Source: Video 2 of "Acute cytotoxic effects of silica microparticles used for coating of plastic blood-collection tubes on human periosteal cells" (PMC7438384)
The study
Some plastic blood-collection tubes are coated inside with silica microparticles, and clinicians use them to prepare platelet-rich fibrin for dental regeneration. The authors wash the particles off such tubes, add them to cultures of normal human periosteal cells (grown from jawbone periosteum of healthy donors) and examine the cells.

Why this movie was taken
It is the silica-treated half of a pair; the other movie is a control without silica. The cells are in a 35 mm dish with medium and microparticles from one tube brand, Neotube (sizes roughly several microns to 40 µm). The dilution used for this movie is not stated. Single-panel, monochrome phase contrast on an inverted microscope, with no fluorescent marker; the stage chamber controls CO2 (5%), humidity and temperature. Images were taken every 10 min for 24 h, starting once cells and particles were in the chamber; the file has 138 frames. No clock or scale bar is visible in the frames supplied.

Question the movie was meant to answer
How do periosteal cells behave over about a day in the presence of the silica microparticles, including their movement and division, compared with untreated cells?

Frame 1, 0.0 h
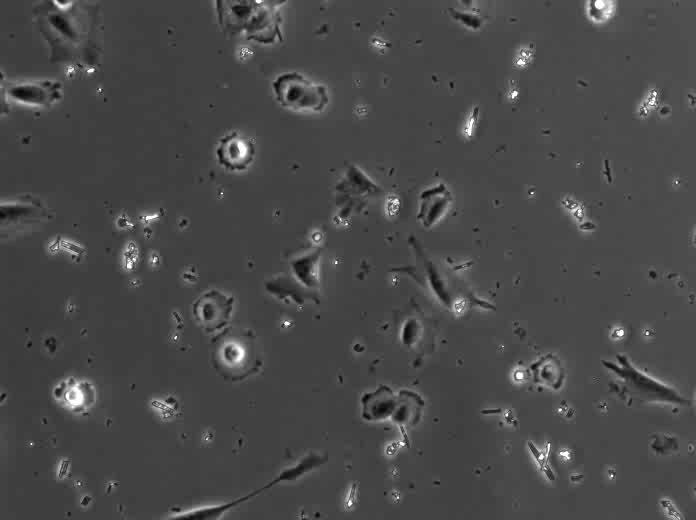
Human periosteal cells are fibroblast-like progenitors from the outer covering of bone. In culture they grip the dish through integrin adhesions, push out actin-driven lamellipodia, contract their rear to crawl, and round up to divide. Their neighbours here are silica microparticles, which are too stiff to deform and, at up to about 40 µm, range from small enough to be engulfed to as long as a cell body. The experiment asks whether contact with these particles changes crawling, division or survival. In other cells, silica can adsorb proteins, disturb membranes and damage lysosomes after uptake.

At the start the cells are sparse and at mixed stages of attachment. Several have a thick, phase-bright centre ringed by a thin, ruffled skirt, the radial spreading expected of cells that are probably still settling after plating; a mitotic or stressed cell could also be bright and round, but the skirt favours spreading. Others are already flat and polarized into spindles or triangles, and two bodies near the lower edge are joined by a long, thin strand, perhaps sisters or one stretched cell. Angular shards and rods, presumably silica, lie mostly between cells, with a few touching cell margins. One still image cannot show uptake or injury.

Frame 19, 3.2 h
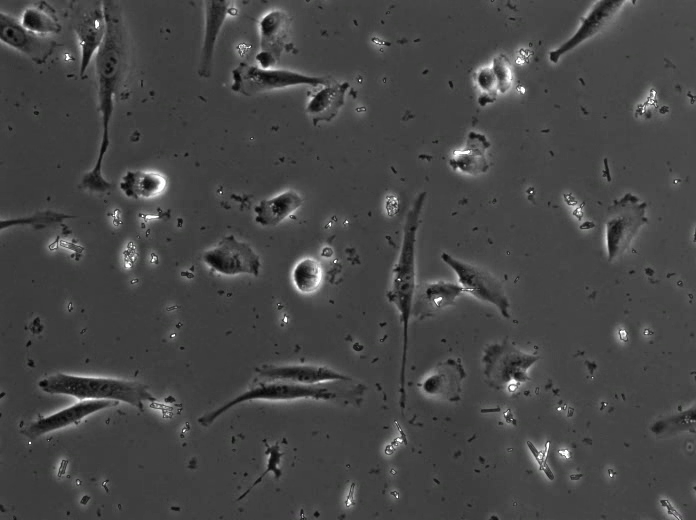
Periosteal cells are crawling and dividing despite contact with silica. Beside a particle at mid-field, a spindle withdraws into a rounded body by 2.1 h, becomes two by 2.6 h, and the pair respreads, one carrying a bright particle. Near the upper margin, another cell rounds and then forms an adjoining pair, consistent with cytokinesis; a formerly flat central cell is now spherical, probably entering mitosis. In animal cells, mitotic rounding reflects adhesion loss, cortical actomyosin tension and osmotic pressure.

Most other cells flatten or elongate, presumably through actin protrusion and rear contraction. One crawls up to a silica rod, which then shifts and turns with it, showing attachment, though phase contrast cannot separate surface binding from uptake.

The settling interpretation was too broad: one bright, ruffled cell stayed compact while migrating steadily toward the left-hand group. The lower strand's remaining body shrank into a knobbly remnant, perhaps a torn-off fragment or dying cell; it has no evident particle contact to implicate silica.

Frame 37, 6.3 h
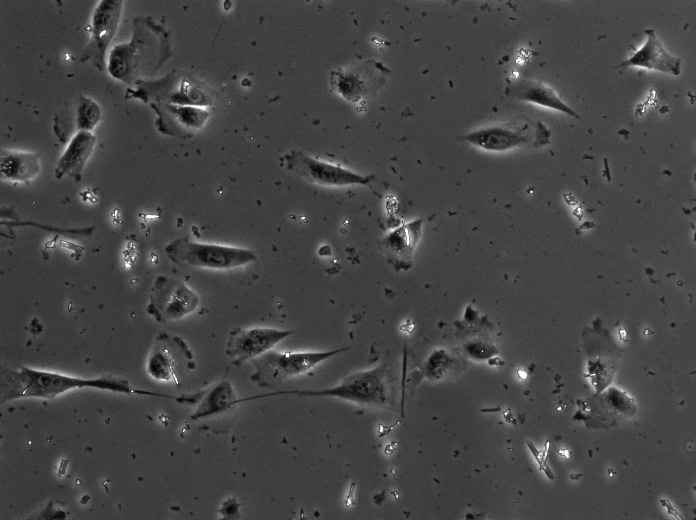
Periosteal cells keep dividing and crawling, and some haul silica with them. The mid-field sphere has become two separating daughters by 3.7 h, confirming mitosis; both spread within about an hour, one with bright particles on or in it. Near the upper right edge, a spindle rounds at 4.4 h with a silica rod jutting from its side, becomes two bodies at 4.7 h, then flattens and parts, the rod staying with one daughter. Because the rod reached well beyond the sphere, it was held at least partly at the surface, and it did not stop the cell from dividing.

The tall spindle moves toward the upper right faster than its tail releases. By 4.7 h the tail has snapped and stays behind as a thin strand, presumably because rear adhesions outlasted contraction; the cell crawls on.

In the lower-left pair, one cell leaves its neighbour carrying a rod that swings repeatedly, so the load does not prevent crawling. Attachment or uptake would both fit.

The compact bright cell continues leftward and flattens by 6.3 h. The knobbly remnant also shortened and shifted downward, so a small motile fragment or living cell now competes with the dying-cell reading.

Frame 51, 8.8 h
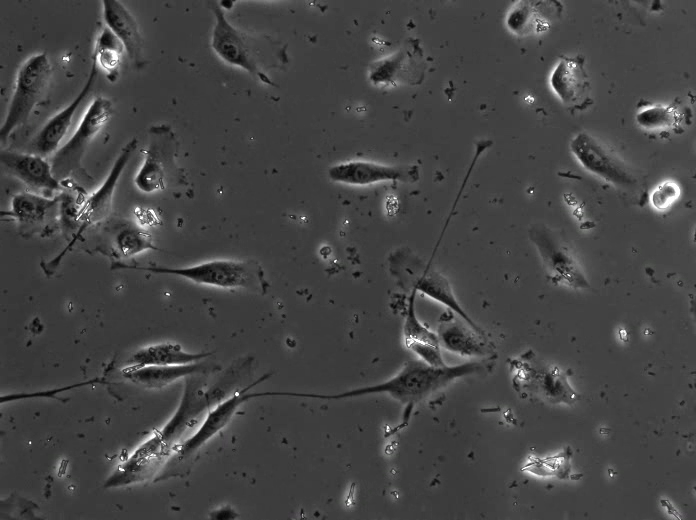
Periosteal cells continue to divide, crawl and gather silica. At the upper left, a particle-bearing cell rounds by 7.9 h and is pinched into two lobes at 8.2 h; by 8.8 h one daughter is flattening while the other, still round, holds bright particles, so this load did not block cytokinesis. At the right edge, a flat spindle rounds into a phase-bright sphere by 8.4 h and is pinched into two joined lobes by 8.8 h, also consistent with cytokinesis.

The mid-field cell carrying the bright rod stretches both ways: its body moves down toward neighbours while a thin process lengthens from the opposite end. Because the process tip also advances, this is probably active protrusion rather than just a stuck tail.

On the left, cells drag a silica clump, which stays put after 8.4 h as one neighbour crawls away with smaller pieces. This favours reversible surface attachment for the clump; the smaller pieces could be attached or engulfed. At lower right, a cell crawls up from below, reaches the crossed rods and compacts around them as the rods change arrangement, suggesting that adhesion and contraction pull them together.

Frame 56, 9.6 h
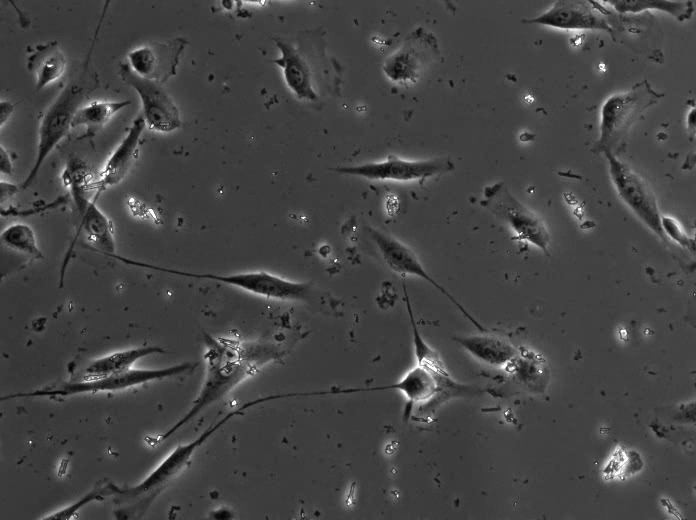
Periosteal cells finish two divisions, continue moving silica, and shed a piece of themselves. The right-edge pair separates into two spheres by 8.9 h, then flattens, so cytokinesis succeeded. The laden upper-left daughters part by 9.3 h; one keeps bright particles while its sister crawls onto another and carries it by 9.6 h. Below the mid-field rod carrier, a stretched cell contracts into a bright, rounded body while its long, thin process persists. It is probably entering mitosis, though strong contraction alone could look similar.

The rod carrier's long process thins, then disappears by 9.3 h, leaving its tip behind. The isolated tip keeps shifting in its former direction; this could reflect residual actin motility or passive drift. The earlier active protrusion therefore did not lead the cell body forward, possibly because tension exceeded the strand's strength.

At lower left, a cell advances a broad lamella toward the upper right as a silica cluster moves with it, while a rod stays at its tail. The lower-right cell carries its gathered rods rightward as a tighter clump. Silica loading is thus compatible with rapid crawling, but attachment and uptake remain indistinguishable.

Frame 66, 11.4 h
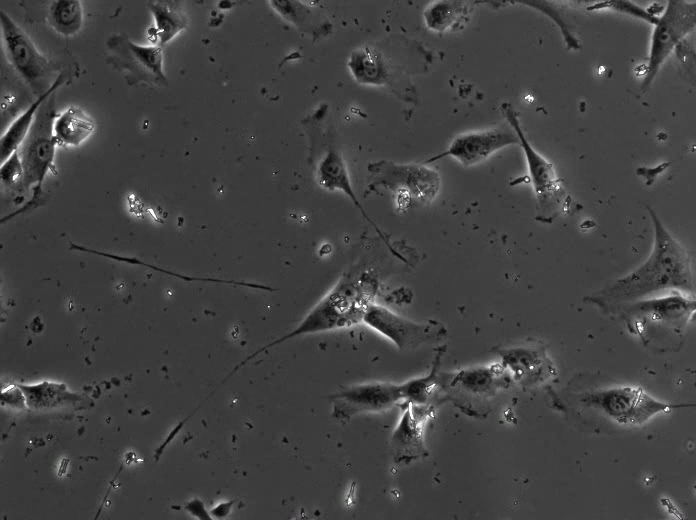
Periosteal cells keep moving and collecting silica, one divides, and several outrun their own rear adhesions. The long-tailed cell left of centre crawls away from the left-hand group; its tail lets go there by about 10.2 h, yet by 11.4 h it lies isolated, severed near the silica-laden cell that crossed it. Traction from its owner probably broke it, though the crossing cell may have helped.

That laden cell reached the same spot at the front of its advancing lamella, with particles gathered around its body and a drawn-out tail behind. Toward the upper right, another cell contracts, turns and reaches a silica cluster, which shifts with it after 11.0 h.

The rounded mid-field cell retracts its long process by 10.0 h and is a single sphere until 10.2 h; at 10.3 h it has become two bright bodies, which respread by 10.5 h beside the rod carrier. Its rounding was therefore mitotic and lasted well under an hour. The lower-right cell and its clump move rightward and probably leave the field.

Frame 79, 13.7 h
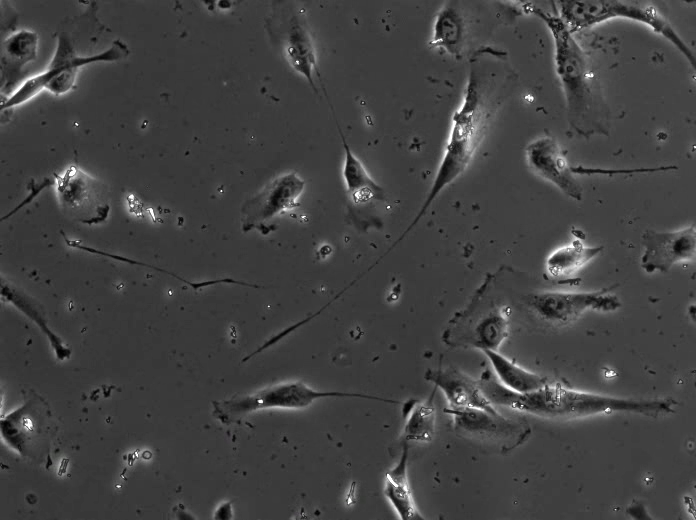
Periosteal cells keep rounding and cleaving under load, and trade silica as they crawl. At the upper left, the bright, laden cell is a sphere by 11.6 h and is pinched into two lobes at 11.9 h, with a silica plate lying across both. Its rounding was therefore mitotic. It respreads from 12.1 h, but by 13.0 h only one laden body can be followed; the sister may overlap a neighbour, or the furrow may have reopened.

A cell above mid-field, carrying a bright clump at 11.4 h, crawls away without it by 12.6 h. The clump stays put until a spindle descends over it by 13.7 h. This handover favours reversible surface attachment for that clump; smaller particles elsewhere could still be engulfed.

The heavily laden mid-field cell parts from its neighbour and pushes a broad lamella toward the upper right, with the particles riding beside its nucleus. Its tail shortens by 12.6 h, then lengthens backward while the body advances, so the rear is probably protruding actively as well as being stretched. Near the right edge, a compact dark fragment lengthens roughly threefold into a thin strand and reaches a nearby cell, perhaps through residual cytoskeletal activity. Another laden cell, right of centre, becomes compact and bright by 13.7 h; contraction or early rounding would fit.

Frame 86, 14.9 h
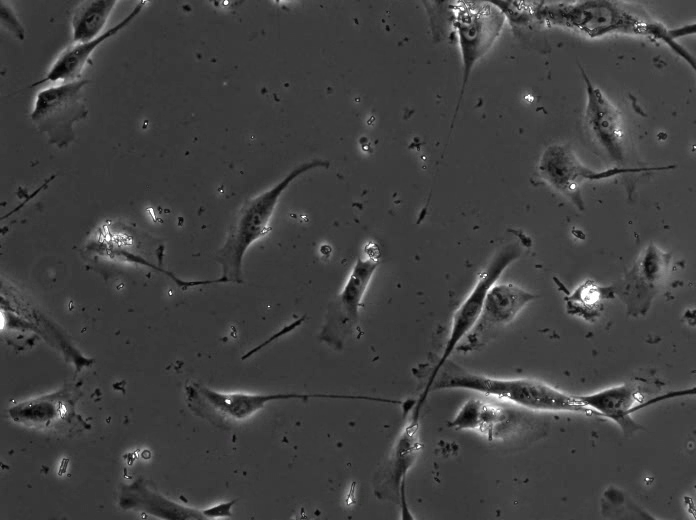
Periosteal cells are cleaving and respreading, redistributing silica and breaking overstretched tails. The laden cell right of centre becomes a sphere by 13.8 h and elongates at 14.2 h; by 14.5 h its bright core has lost about 40% of its area, and a thin skirt spreads beneath it. That fits cytokinesis with one daughter flattening while the other stays round, though the two are not yet separate. Below the long horizontal cell, another rounds by 14.2 h, is two-lobed at 14.5 h and flattens by 14.9 h, with most of the particles on one lobe; this too is consistent with cytokinesis.

The tall laden cell's tail snaps between 14.0 and 14.4 h. Its owner-side remnant recoils toward the retreating body while the distal piece stays behind, so tension had built up along the tail even if its rear was also protruding.

The upper-middle spindle drags its clump downward, but the clump shifts from ahead of the nucleus to the trailing end, as expected for surface cargo carried rearward or overtaken. The left-hand laden cell gathers most of a neighbouring clump and reaches the severed strand, which shortens, probably through pulling or uptake.

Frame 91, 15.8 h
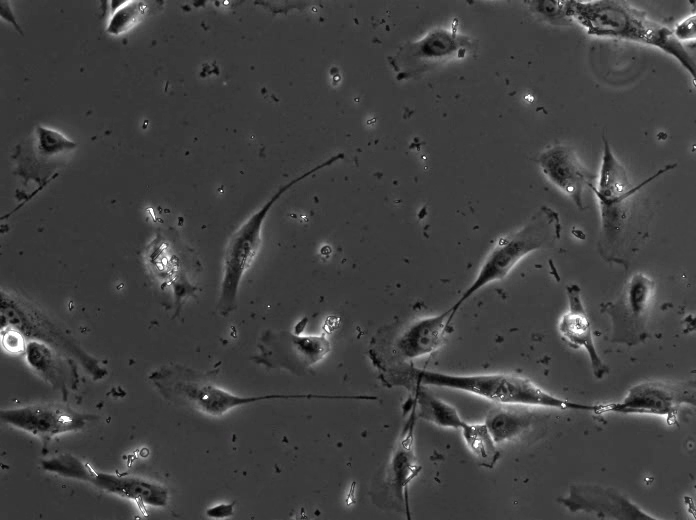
Periosteal cells are parting from neighbours and letting go of overstretched tails while still handling silica. The polygonal cell beside the tall mid-right spindle spreads a lamella down and to the left, while the spindle fans its front the opposite way; by 15.8 h they have slid apart, with only a thin strand between them.

Below the long horizontal cell, the two lobes of 14.5 h are now two flattened bodies drawing apart on a narrow link, the silica staying mainly with one. With their large flat neighbour, three cells now stand where two did, so this was a division. The laden cell right of centre extends processes from a flat body while its small bright core sits over it, as expected if one daughter has spread beneath a sister that is still round; a single contracted cell remains possible.

The upper-middle and lower-left cells lose tails. The tall cell's abandoned tail shortens by 15.2 h before any cell visibly reaches it, probably through elastic recoil or residual actomyosin contraction. The left-hand laden cell draws in the severed strand by 15.6 h, keeping its particles clustered around its body.

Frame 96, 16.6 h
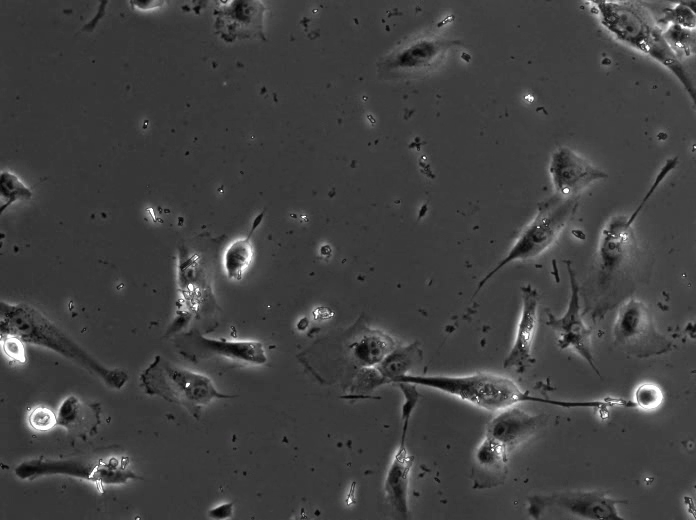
Several periosteal cells give up their grip on the dish and round, probably to divide. The cell touching the right tip of the long horizontal cell becomes a sphere by about 16.1 h. The upper-middle spindle draws in both ends over about half an hour, reeling in its long process intact to leave a bright ovoid. At lower left, a particle-bearing cell becomes a sphere only at 16.6 h, so silica does not prevent rounding. Mitotic entry fits all three, but contraction or stress remains possible until daughters appear.

Right of centre, the laden cell opens into two bodies by 16.3 h, then two separate cells, one carrying most of the particles. This confirms that it divided; its daughters stayed overlapped until they crawled apart.

Elsewhere, a cell crawls left, leaving its bright clump behind, again favouring surface attachment. The left-centre cell's long tail breaks near 16.6 h; its stump recoils while a distal fragment remains, implying stored tension.

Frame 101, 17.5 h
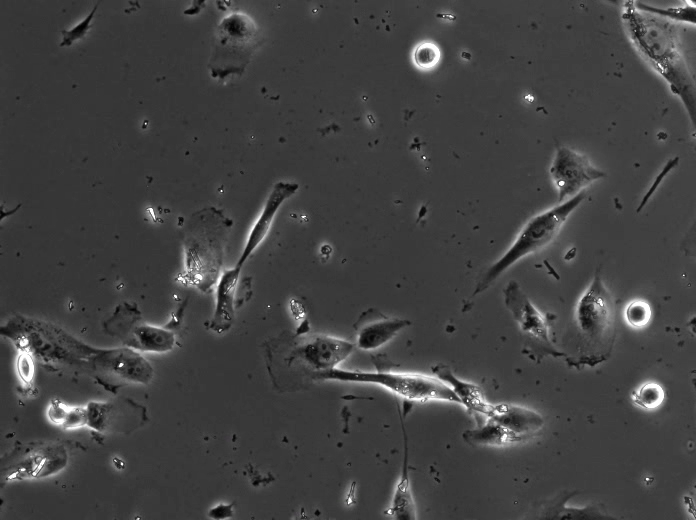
Periosteal cells complete two divisions, one of them carrying silica, as others begin to round. The upper-middle ovoid is pinched into two joined lobes by 16.8 h, and its daughters stretch in opposite directions while still linked at 17.5 h, confirming mitosis. The particle-bearing lower-left sphere becomes two lobes by 17.2 h and starts respreading, so its silica load did not block furrowing.

Near the top, a flat spindle rounds by 17.0 h; a spread cell at the right follows by 17.2 h, probably also entering mitosis. The sphere beyond the long horizontal cell has stayed round for about 1.4 h without daughters, so slow mitosis or stress remains open.

Near the right edge, a cell moves down while pulling one end of the free strand that formed there by 13.7 h. The link gives way by 17.2 h and the strand shortens, so this shed piece of cell can still be stretched and recoil hours after losing its owner. In the left-hand group, two cells advance onto the long cell's process and settle alongside it, rather than visibly recoiling on contact; the long horizontal cell meanwhile withdraws its right-hand process.

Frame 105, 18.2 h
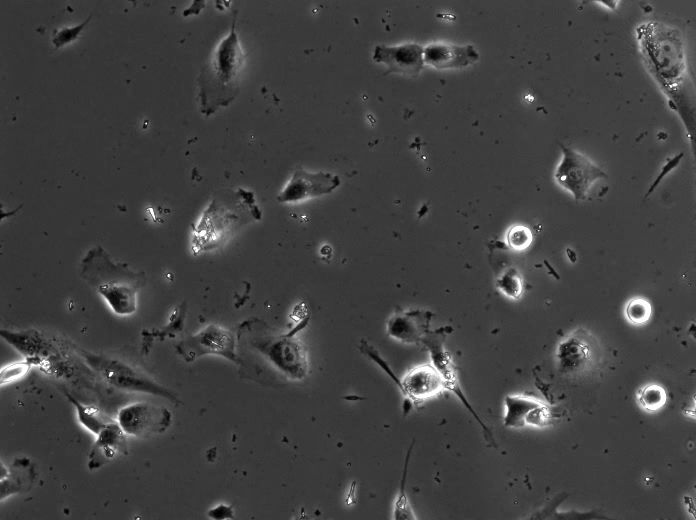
Periosteal cells complete another division and pull earlier daughters apart. The sphere near the top cleaves by 17.7 h and its daughters flatten by 17.9 h, ending stretched but still joined at 18.2 h, so its rounding was mitotic and lasted under an hour. The upper-middle daughters' thin link gives way between 17.7 and 17.9 h; both compact, then respread, consistent with opposing traction breaking the bridge and releasing tension. The laden lower-left daughters elongate normally, with the bright clump remaining mainly with one.

The spindle at mid-right rounds into a sphere by 17.9 h, and the long horizontal cell contracts into a bright ovoid while processes persist; either may be entering mitosis. The lower right-hand sphere is still undivided after about 2.1 h, far longer than the top cell, which strengthens mitotic delay or stress without linking either to silica.

At left, a cell extends a lamella up and away from the group, so its alignment there was temporary.

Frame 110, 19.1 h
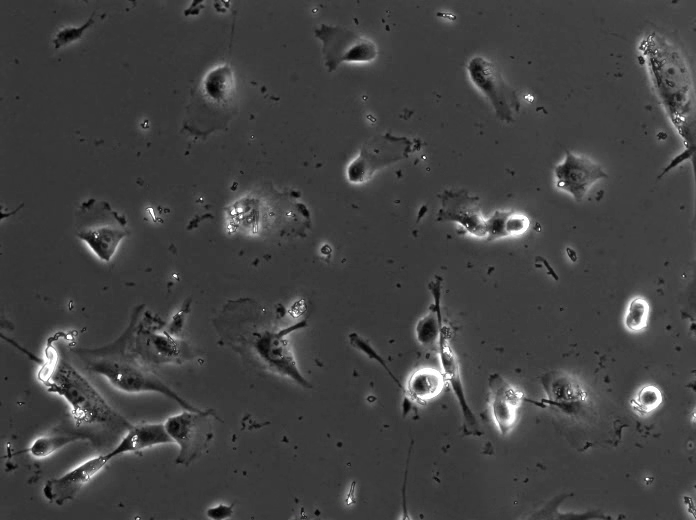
Periosteal cells finish separating one set of daughters and begin pinching two more. The top pair crawls apart, drawing its bridge into a taut thread by 18.9 h; by 19.1 h the thread has gone and both cells have compacted and turned. Traction probably helped break it, though abscission could have cut it. The mid-right sphere, round since 17.9 h, gains a darker body beside it by 19.1 h, and the upper of the two right-hand spheres becomes two-lobed then; both suggest cytokinesis. The lower right-hand sphere remains single after about 3 h, strengthening delayed mitosis or stress. The former long horizontal cell completes rounding while keeping thin processes, as mitotic retraction fibres or strong contraction would.

In the left-hand group, a cell contracts, then spreads a broad lamella among dark pieces by 18.9 h. The large granular cell withdraws from the edge as a thick, bright body lies along its rear; a rounded body has sat there since about 15 h, so this may be an attached cell as well as a retracting margin. The laden lower-left daughters stretch apart but stay narrowly joined, with the clump mainly in or on one.

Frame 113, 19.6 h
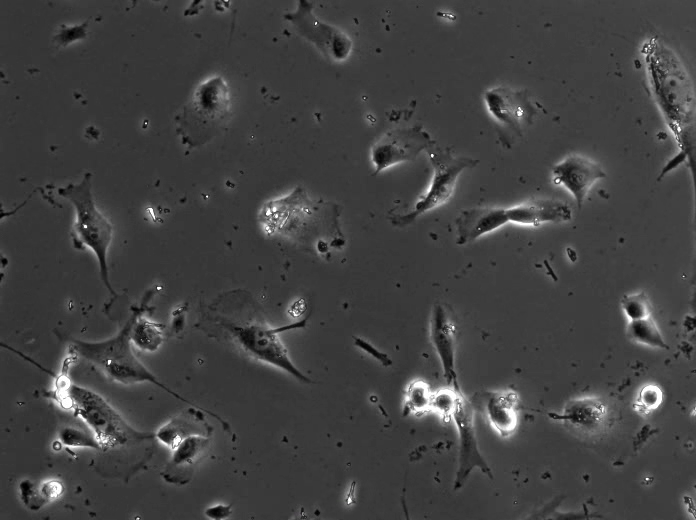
Periosteal cells complete three more divisions. The upper right-hand cell becomes two spheres by 19.3 h, and both flatten while still touching by 19.6 h, confirming cytokinesis. The mid-right sphere is two elongating bodies by 19.4 h, still joined end to end at 19.6 h. The former long horizontal cell splits into two bright bodies between 19.4 and 19.6 h, so its rounding was mitotic; its left-hand process has separated and stays behind. The lower right-hand sphere remains single after about 3.5 h, so division elsewhere in the field makes a general block unlikely.

The laden lower-left daughters part between 19.3 and 19.4 h, then compact in opposite directions, each with bright particles. That recoil suggests traction broke their bridge, though abscission may have weakened it.

At left, a triangular cell pushes a long process down to the group, with a small fan at its tip, probably actin-driven protrusion. The granular silica carrier above mid-field crawls rightward until its margin meets another particle. The bright body on the large granular cell breaks up into rounder lobes, resembling blebs, retracting membrane or a dividing or fragmenting attached cell.

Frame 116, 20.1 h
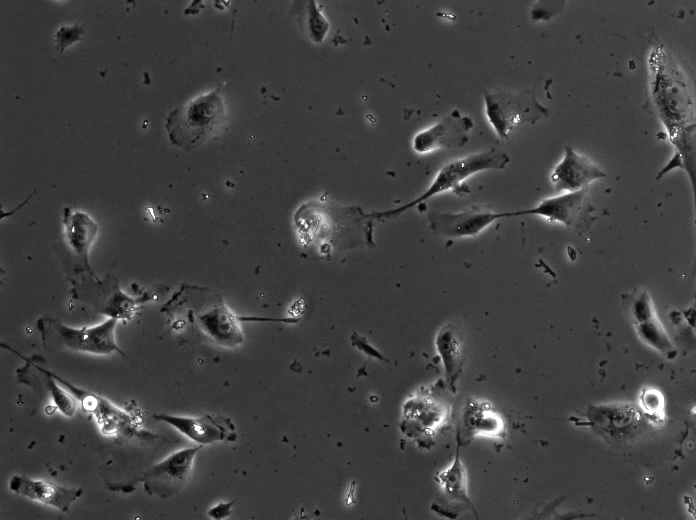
Periosteal cells respread after division while neighbours crawl apart. The former long horizontal cell's daughters stay bright and round until about 19.8 h, then lose height and flatten into one overlapping patch by 20.1 h, presumably as adhesions re-form. The mid-right daughters pull in opposite directions and draw their bridge into a thin cord by 20.1 h, while the upper right-hand daughters elongate still touching. A laden lower-left daughter also flattens. The lower right-hand sphere stays single after about 4 h, now touched by its neighbour's advancing lamella.

In the left-hand group, the triangular cell's body follows its new process down while its upper end withdraws, so this protrusion, unlike the rod carrier's, led the body. Its neighbour crawls left until its long tail thins and breaks by 20.1 h. The broad cell beside them draws in its lower tail by 20.0 h and spreads onto silica, while its anchored process straightens and lengthens under probable tension.

The lobes on the large granular cell consolidate into bright, rounded bodies that shift along it, favouring blebs, shed fragments or an attached rounded cell over a simple fold.

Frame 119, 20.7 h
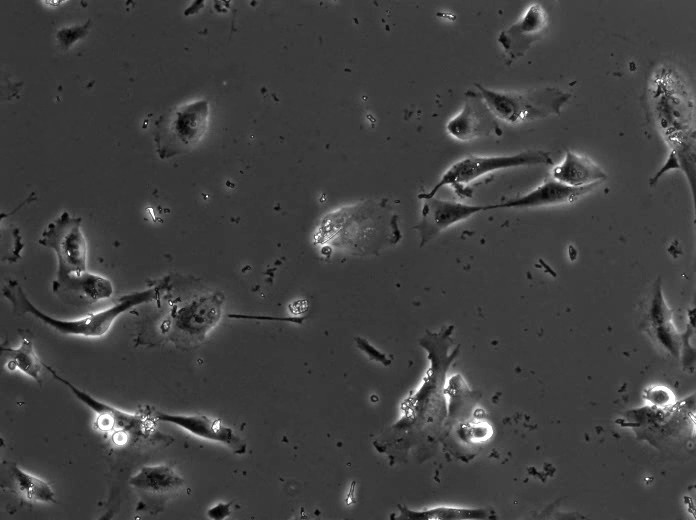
Periosteal cells trade old attachments for new directions of spreading. Left of the mid-right daughters, a spindle tethered to the granular silica carrier keeps pulling as its tail thins, then frees it between 20.5 and 20.7 h. The tail recoils intact toward its owner, so tension was released at the adhesion rather than by breakage. The mid-right daughters' bridge still holds at 20.7 h. The broad left-hand cell recentres and flattens, drawing away from its straight process until at most a fine tether joins them; the process stays behind with its silica clump.

The cell left of it extends a process to the right while shedding its lower point; a silica rod turns at the advancing tip, implying surface contact. Lower down, the patch formed by the former long horizontal cell's daughters respreads as one tall, branched, heavily laden fan. No boundary between two cells is visible, so they overlap closely or their furrow reopened. The cell below compacts, then elongates sideways.

The large granular cell bears two bright spheres, not one, fitting large blebs, fragments or daughters of a rounded cell attached to it. The lower right-hand sphere remains undivided after about 4.6 h.

